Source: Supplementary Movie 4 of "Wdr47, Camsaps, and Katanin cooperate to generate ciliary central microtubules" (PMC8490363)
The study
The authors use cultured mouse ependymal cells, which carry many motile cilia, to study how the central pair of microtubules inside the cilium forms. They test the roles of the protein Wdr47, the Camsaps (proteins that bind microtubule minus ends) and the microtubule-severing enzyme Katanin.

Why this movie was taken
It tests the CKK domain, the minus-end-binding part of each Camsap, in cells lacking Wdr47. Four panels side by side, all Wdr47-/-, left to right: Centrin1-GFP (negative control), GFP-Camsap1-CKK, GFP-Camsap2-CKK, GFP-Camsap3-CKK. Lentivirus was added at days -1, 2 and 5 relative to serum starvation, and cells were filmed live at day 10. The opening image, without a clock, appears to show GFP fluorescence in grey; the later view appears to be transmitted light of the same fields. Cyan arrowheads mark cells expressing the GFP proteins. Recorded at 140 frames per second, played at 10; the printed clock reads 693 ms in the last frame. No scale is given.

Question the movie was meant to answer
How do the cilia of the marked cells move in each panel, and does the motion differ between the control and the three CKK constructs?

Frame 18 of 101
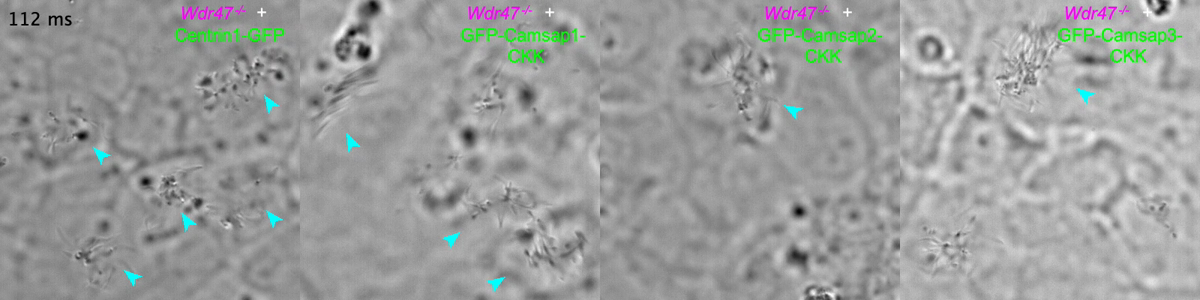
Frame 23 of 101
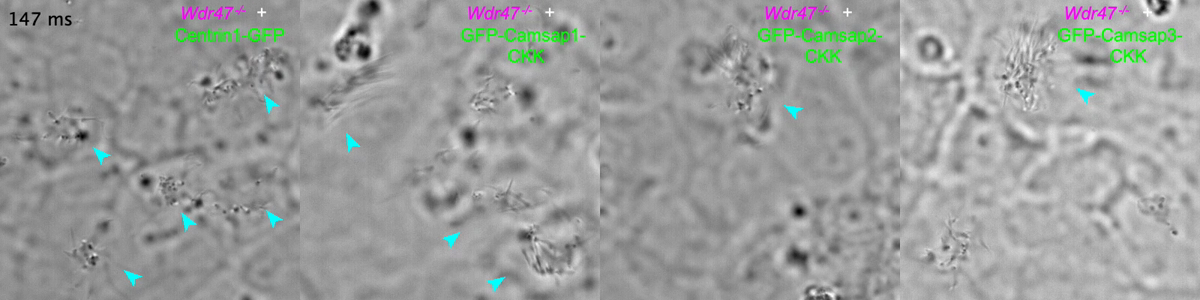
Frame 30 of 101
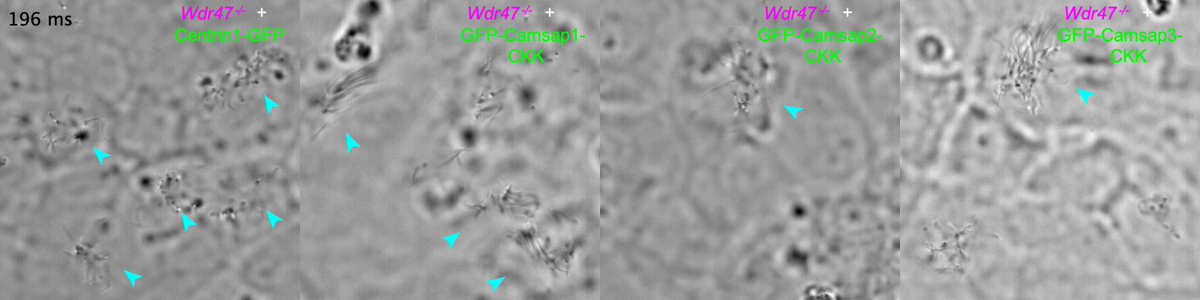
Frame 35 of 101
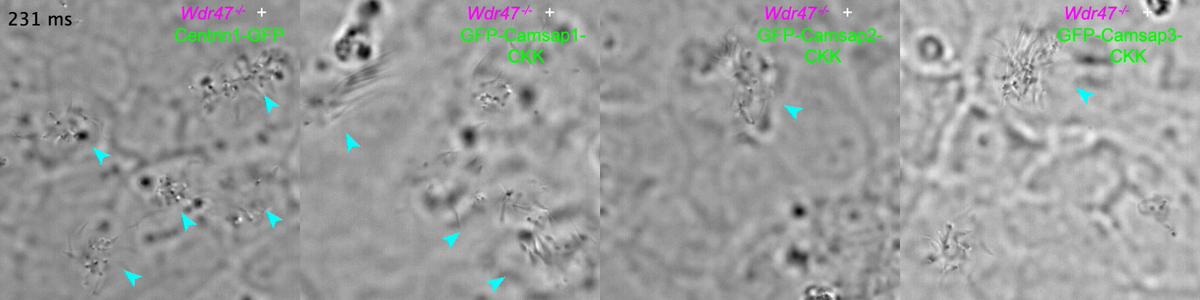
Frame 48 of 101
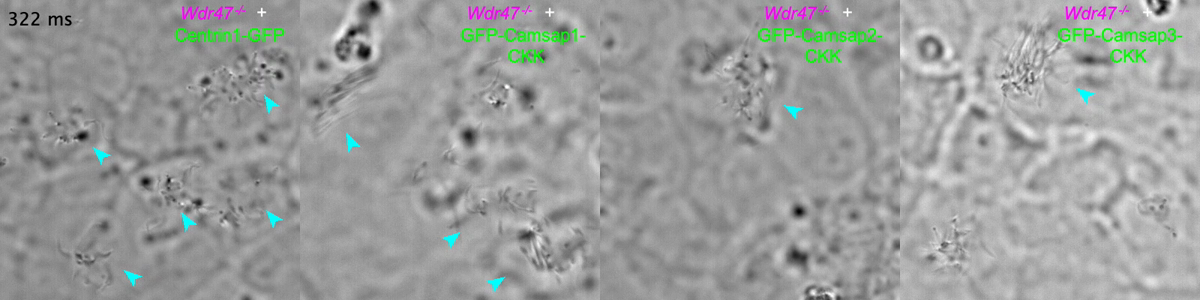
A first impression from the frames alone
A free particle drifts steadily toward the marked Camsap3-CKK tuft, a possible built-in readout of ciliary flow. Seen: a small dark speck leaves the fixed cell-border contrast and moves along a nearly straight path toward the marked tuft's flank in successive close-ups (clear from about 112 to 693 ms). It covers very roughly 8% of a panel width, a good fraction of a tuft's diameter, while fixed features in the close-up stay still, so it is not stage drift. The path looks directed and not like a random walk. Inference: the CKK-expressing tuft, perhaps with the rotating neighbour, draws fluid in a set direction. Established: planar asymmetric beating propels fluid along one axis, whereas circling cilia tend to stir locally. The notes judged rescue only from ciliary posture; net transport would be an independent functional test. Alternatives are bulk medium flow or fast transport inside a cell, though the distance in about 0.6 s seems large for motor-driven cargo. One particle only, and no scale is given.

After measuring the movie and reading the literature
Speck near beating cilia drifts in jerks
One tiny speck near one group of beating cilia creeps toward it in forward-and-back jerks, about 22 per second, matching the rhythm of the nearest cilia, so it is probably riding the fluid they stir; one speck cannot show that the treatment restored fluid pumping.

What cannot be tested comes first. There is one speck, in one of four panels of one of six movies. The panel holds no second tracer to rule out a background current, and no control tuft has a free speck beside it. So neither the source of the net drift nor any effect of CKK can be established.

What is seen is solid. A small dark speck was followed through all 100 clocked frames. It moves 30.6 px, a tenth of the panel, nearly straight and within about 10 degrees of the direction of the marked Camsap3-CKK tuft, while fixed features stay within 0.06 px. Mean squared displacement at 40 frames is 184 px2 along the path and 3.4 across it. The motion is directed.

It is not steady, as the first reader wrote. The speck jerks forward and back at 22.2 Hz, with 43% of steps backward; smoothly moved synthetic specks show one-tenth of that wobble. The marked tuft peaks at 22.9 Hz overall and 22.3 Hz in its nearest third. The speck-facing side is phase-locked to the speck beyond phase-randomised tracks (p=0.007, region chosen after a first look), and panels 1-3 show nothing. The simplest explanation is a particle in fluid that feels the nearest cilia.

Several measurements go against a clean story. The tuft as a whole is not locked (p=0.065; p=0.13 and 0.76). The neighbour's looping tip also passes (p=0.017), through the second harmonic of its 11 Hz beat; the speck lacks the 11 Hz fundamental, which makes that tip a weaker candidate. Power at 18.3 Hz in the near third almost equals that at 22.3 Hz.

The claim of a built-in readout of rescued pumping is not supported. With an inferred scale of 0.24 um/px (compatible noise texture) the speed is about 11 um/s, near the normal-cilia bead mean. But Fig. 1h also shows vortices and occasional fast beads in knockout cultures, and the clip ends before the speck passes the tuft.

The paper measured bead flow only for Wdr47+/+, +/- and -/-. CKK rescue was scored by beat pattern, EM and Hydin (Fig. 6, Supplementary Figs 6 and 7). I found no CKK flow data. Beat-rate oscillation with slow net drift is expected from theory (PMC5510810). This is a known kind of ciliary hydrodynamics, and a pointer to an undone bead assay.

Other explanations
1) Steady background current plus beat-driven jiggle: about 30% for the origin of the net drift. For: no second tracer. Against: drift aims within about 10 deg of the tuft (n=1).
2) Drift diagnostic of CKK rescue: about 20%. For: inferred about 11 um/s is near the normal-cilia bead mean (about 12 um/s), above the knockout mean (about 2 um/s) (read off Fig. 1h). Against: Fig. 1h also shows vortices, a directional arrow and beads up to about 17 um/s in knockout cultures; the clip ends before the speck reaches or passes the tuft; the tuft's GFP is dim and out of focus; my optical-flow beat axis is weak.
3) The rotating neighbour's tip drives the rhythm through a harmonic: about 10%. For: coherent patch p=0.017. Against: its fundamental, 11 Hz, is nearly absent in the speck.
4) Tip of a long cilium, or debris on an invisible strand: about 8%. Against: no shaft or thread seen, and it translates 31 px. A strand is not excluded.
5) Intracellular cargo: about 5%. Against: inferred speed above ordinary motor speeds (general knowledge), reversals at the beat rate while fixed contrast stays still.
6) Stage drift, splice or tracker noise: <2%. No jump after the opening fluorescence frame, no repeated frames; fixed features still.
7) Brownian motion: <2%.

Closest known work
Nearest: PMC8490363 (source, opened): bead flow by normal versus Wdr47-/- ependymal cilia, Fig. 1h. Same: tracers moved by cultured ependymal cilia. Differs: no CKK cells, 20 fps, no within-beat motion.
PMC5510810 (opened, passages): model of bead transport by cilia; oscillatory flow at first order, steady flow at second, slightly wavy bead paths near the ciliary wall. Same: oscillation plus drift. Differs: airway theory with metachronal waves.
PMC5510807 (opened, passages): high-speed bead tracking at human nasal ciliated edges; straight trajectories selected, mean transport velocity measured. Differs: tissue, and no per-beat reading in the passages read.
PMC12979858 (opened, passages): Wdr47, JHY, SPEF1; no tracer-flow assay in the passages returned.
PMC6197291 (abstract only): beads attached to ciliary tips.
Left as new: a single within-beat tracer record beside one Camsap3-CKK tuft; no new principle.

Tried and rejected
Whole-tuft phase-locking, by principal component (p=0.065) and by mean coherence (p=0.13 and 0.76), came out against a tuft-wide lock; only the near side is locked. The coherence map alone does not identify the driver, since the neighbour's 11 Hz tip also passes through its harmonic. Optical-flow beat axes were too weak to compare with the drift. A local high-pass tracker failed its positive control by losing the main speck, so its results are not used. The automatic cross-movie tracker returned mostly cilia tips, checked by eye for selected tracks.

